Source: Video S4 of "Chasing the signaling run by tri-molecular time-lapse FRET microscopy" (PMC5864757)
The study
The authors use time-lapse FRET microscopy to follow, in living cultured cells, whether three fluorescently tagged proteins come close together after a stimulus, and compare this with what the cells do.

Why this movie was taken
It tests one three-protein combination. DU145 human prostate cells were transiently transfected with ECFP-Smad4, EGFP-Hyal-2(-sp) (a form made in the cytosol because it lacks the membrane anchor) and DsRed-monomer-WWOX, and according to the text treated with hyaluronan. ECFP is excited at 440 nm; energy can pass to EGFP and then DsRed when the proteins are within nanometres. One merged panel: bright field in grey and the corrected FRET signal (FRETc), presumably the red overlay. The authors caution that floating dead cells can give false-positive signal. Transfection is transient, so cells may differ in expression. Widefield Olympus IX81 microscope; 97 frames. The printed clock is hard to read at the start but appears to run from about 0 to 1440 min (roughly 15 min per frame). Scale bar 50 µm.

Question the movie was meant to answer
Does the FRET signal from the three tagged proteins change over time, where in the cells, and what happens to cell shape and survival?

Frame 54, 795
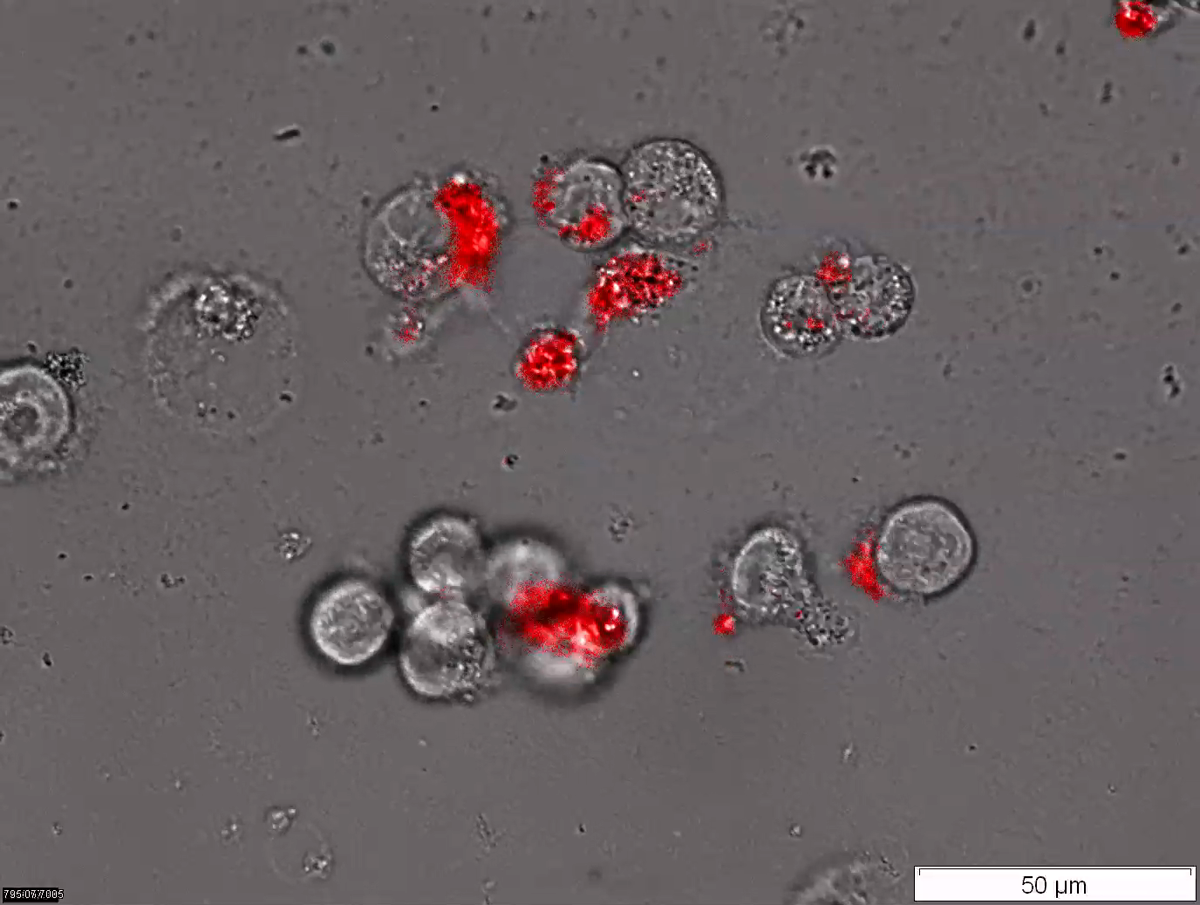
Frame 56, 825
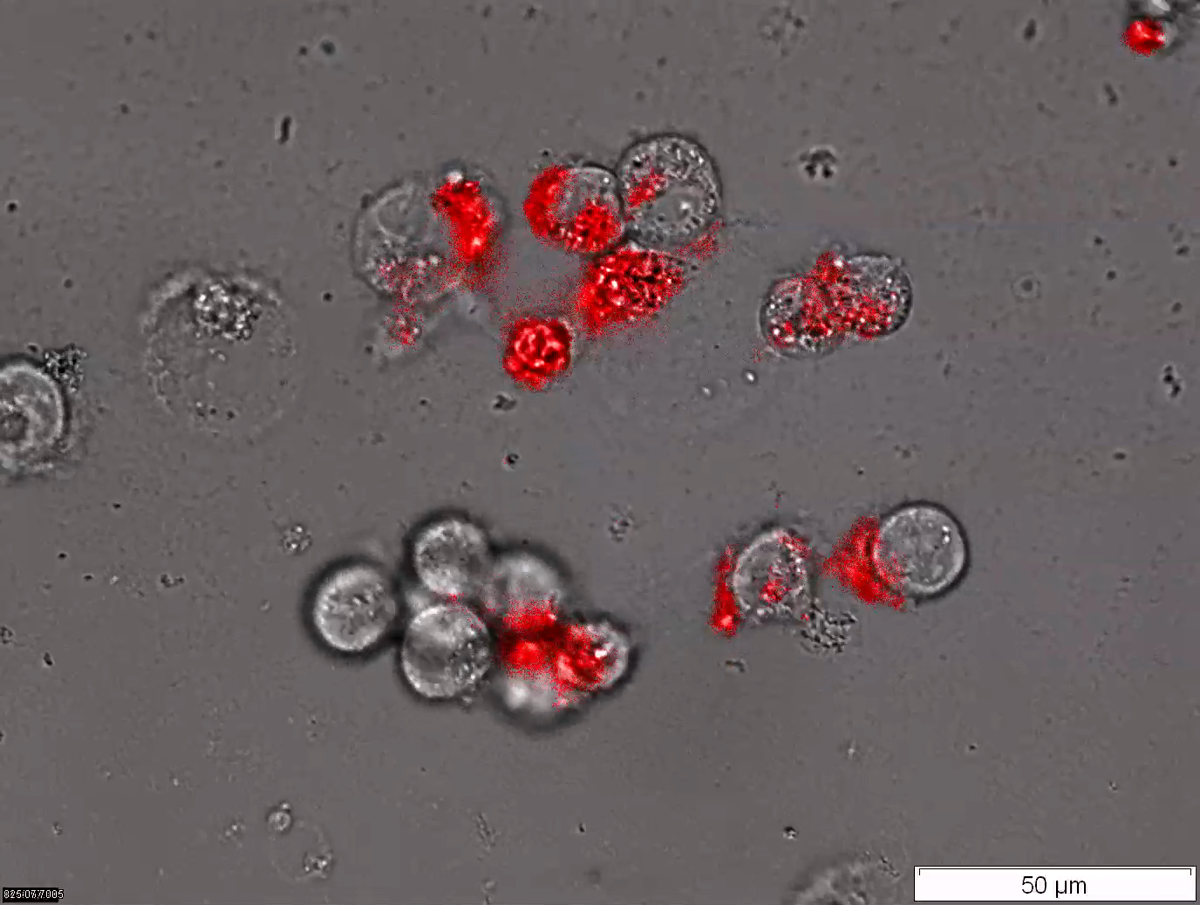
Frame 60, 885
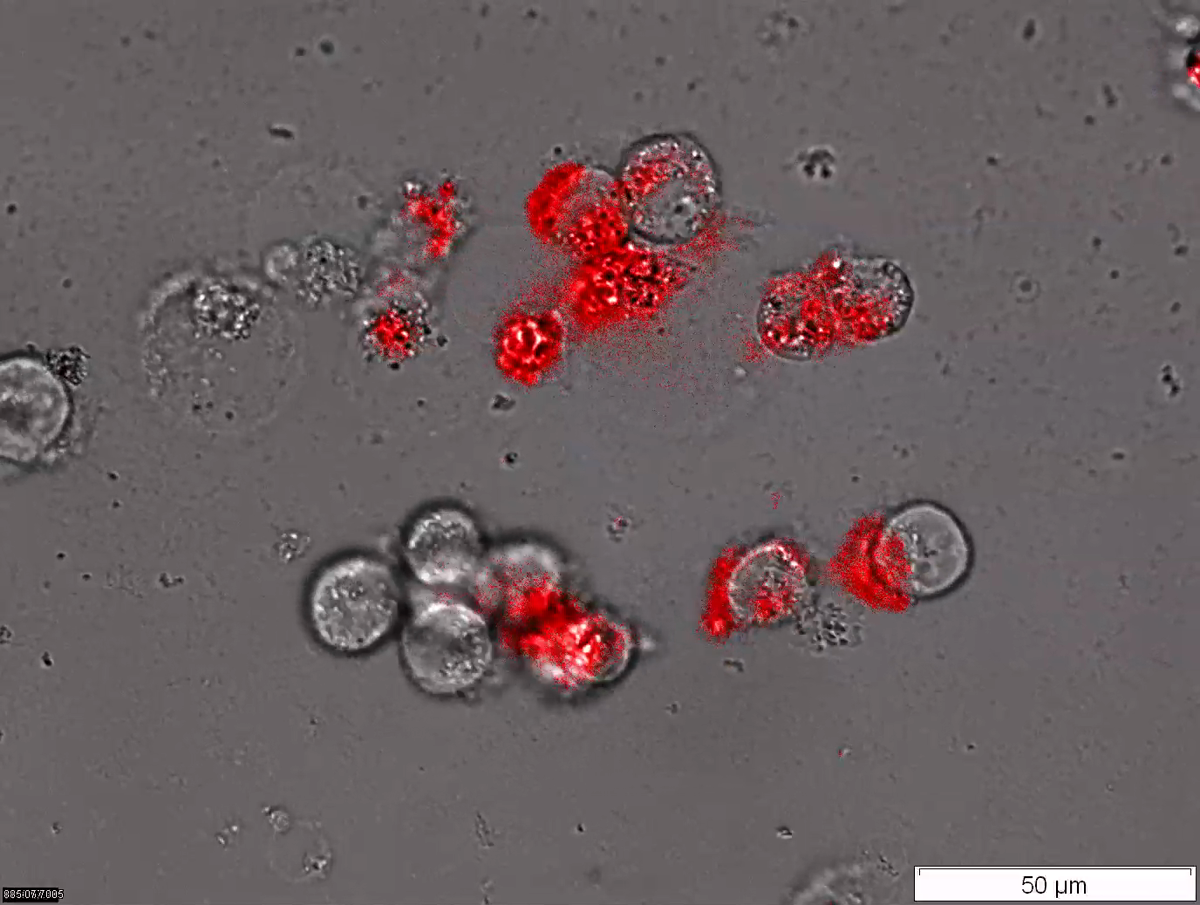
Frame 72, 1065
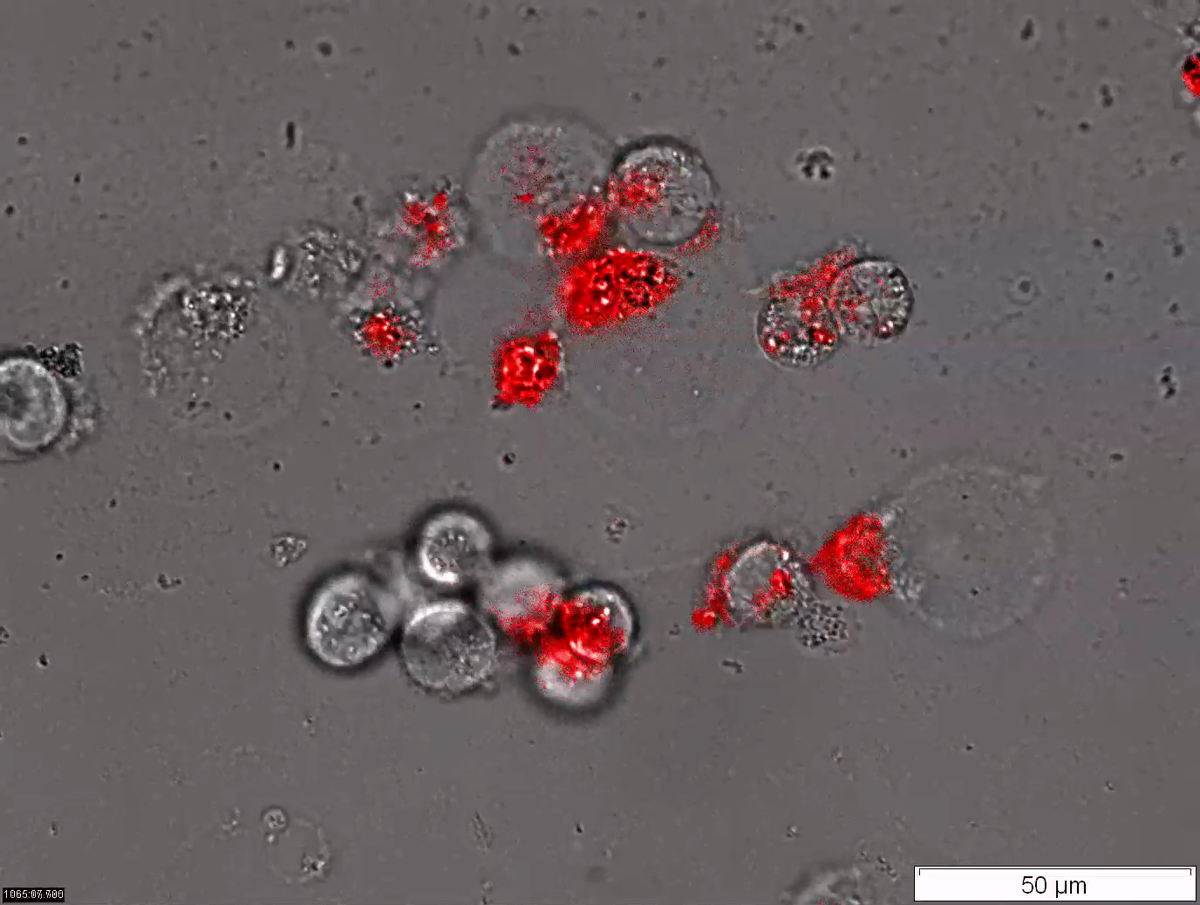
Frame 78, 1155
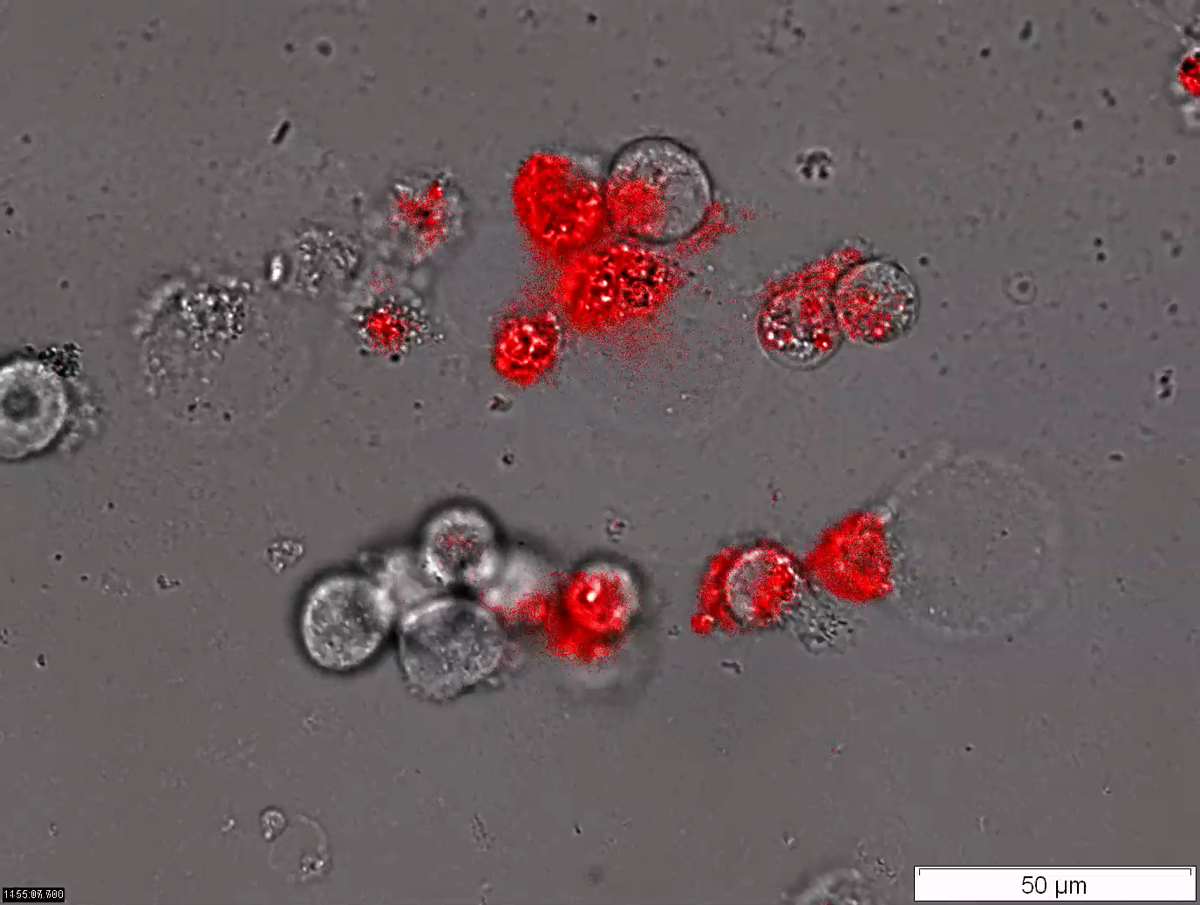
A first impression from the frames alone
FRETc gathers on one side of a cell hours before the opposite, FRETc-poor side balloons. Seen: the right-hand upper cell gains a FRETc flank patch from about frame 48. It broadens to a cone by frames 56-66 while the round body stays smooth and mostly negative, and only by frame 69 does that body inflate, leaving the cone at its base. The outer sheet cell forms a FRETc crescent by frames 54-56, then balloons at about 68-72. The second sheet cell swells from about frame 84 with FRETc at its base. In the isolated pair, a dense FRETc band lies beside a mostly negative round body that later swells and fails. Inference: complex-rich, granular cytoplasm may segregate from a clear compartment before volume control fails, so the patch could mark the base of the future balloon. Some apparent pairs of cells may be single polarised cells. The notes treat retention in the base as an outcome; here polarity comes first. Field-wide sensitivity rises also enlarge patches, but cannot by themselves explain the one-sided position.

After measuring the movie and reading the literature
One-sided red patches rarely foretell cell ballooning
In one of the four named dying prostate cells, a red interaction signal sat on one side for about five hours before the other side ballooned, but the other three were mixed, contrary or looked like two overlapping bodies, so the signal cannot be said to predict ballooning.

The claim is that, in dying DU145 cells, the three-protein FRETc signal collects on one side hours before the opposite side balloons. It holds cleanly in 1 of 4 named cells. The deciding tests, 3D imaging with markers and blind scoring of many cells, cannot be run on this movie.

The clean case is the right-hand upper cell. It has no patch at f46, gains a left-flank patch at f48, and that patch grows to a cone while the round body stays smooth. The body begins to enlarge at f67 and is clearly inflated by f68, about 165 degrees from the patch by hand circles.

The other three do not carry a rule. The outer sheet cell first bumps in its weak-signal gap, as claimed, but its finished balloon lies on the side of the named crescent. In the second sheet cell the patch is left to upper left at f54-66 and lower left only from about f78, so its early position did not foretell the modest upward swelling. In the isolated pair, the grey body's granules leave apart from the red band when it fails, which suggests two bodies. Two unnamed cells lean weakly towards the claim by eye, without full balloons.

Timing is weak evidence. Red area jumps in eight regions at f53-58, in cells that balloon and cells that do not, and fixed debris sharpens at about the same time. This is not simple gain: one pair loses red, far background stays at zero, mean red of positive pixels does not rise, and the right-hand patch starts earlier. The step may be the real late phase of Fig 1e. Either way patch growth is not specific to a coming balloon.

Two comparisons, one cell and one movie, argue against FRETc setting direction. A FRETc-negative cell at the left gathers its granules to one side and balloons. Video S5, with another protein set, shows one-sided patches for hours and no terminal balloon, although some blebs arise away from the patch.

A thin foot or an adjoining cell beneath a rounded body is my preferred reading, but it is inferred. The cone keeps its area as the body fails, yet it shifts slightly, brightens slightly and stays attached to the rim, so one polarised cell remains possible.

The source paper prints the end state in Fig 2f and one-sided patches in Fig 2g. The nearest report, PMC5386674, describes the same experiment without patch order in the passages read; an earlier bubbling paper calls direction unknown. What remains is one suggestive cell.

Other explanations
A. FRETc-rich granular cytoplasm segregates first and sets the balloon's base (reader's inference), about 10%. For: right-hand cell; the outer cell's first bump is in the gap; two unnamed cells lean that way. Against: outer cell's finished balloon is on the crescent side; second cell's early patch is elsewhere; dark granules in the right-hand cell lie at the junction, outside the red cone; S5 patches without terminal balloon.

B. Generic lytic swelling in which granules or nucleus sit to one side and clear membrane balloons from the free side, independent of FRETc, about 22% (compatible with the best explanation). For: a FRETc-negative cell at left does this at f44-48, n = 1. Against: no compartment markers; negative overlay does not prove the proteins are absent.

C. The authors' nuclear bubble, about 5%. For: one balloon per cell. Against: no DNA marker; the whole body outline seems to expand. Untested.

D. Pure display gain or focus artefact with no real asymmetry, about 3%. For: shared step. Against: stable patch position for about 5 h, start before the step, zero far background.

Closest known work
Nearest: PMC5386674 (opened by passages), the original report of this experiment: same tags, HA, one-bubble death at 5-16 h with a starred bubble. It ties death to the complex in the nucleus; the passages read do not say that an earlier patch side predicts the balloon. Left as possibly new: only that order, seen cleanly in 1 of 4 cells.
PMC4480731 (opened by passages): UV/cold-shock bubbling in COS7, one bubble in a single direction; says how direction arises is unknown. Different trigger, no patch polarity in the passages read.
PMC6294780 (not opened): pyroptosis events before rupture, a lead only.
PMC9941493 (not opened): autofluorescence-corrected FRET, a lead only.

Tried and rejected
Automatic circle fits worked moderately for the right-hand body before lysis and failed for the outer cell and the balloons; balloon positions are hand circles on an overlay, not blind. Circles for the isolated pair at f33-50 fit poorly and were not used. First region boxes were misplaced and redone. The background-haze region showed no clear step and was too variable to use. The last two literature searches (patch predicting bleb site; bubble from the nucleus) were refused at the call limit, so novelty is weakly tested. Searches that ran: checks.

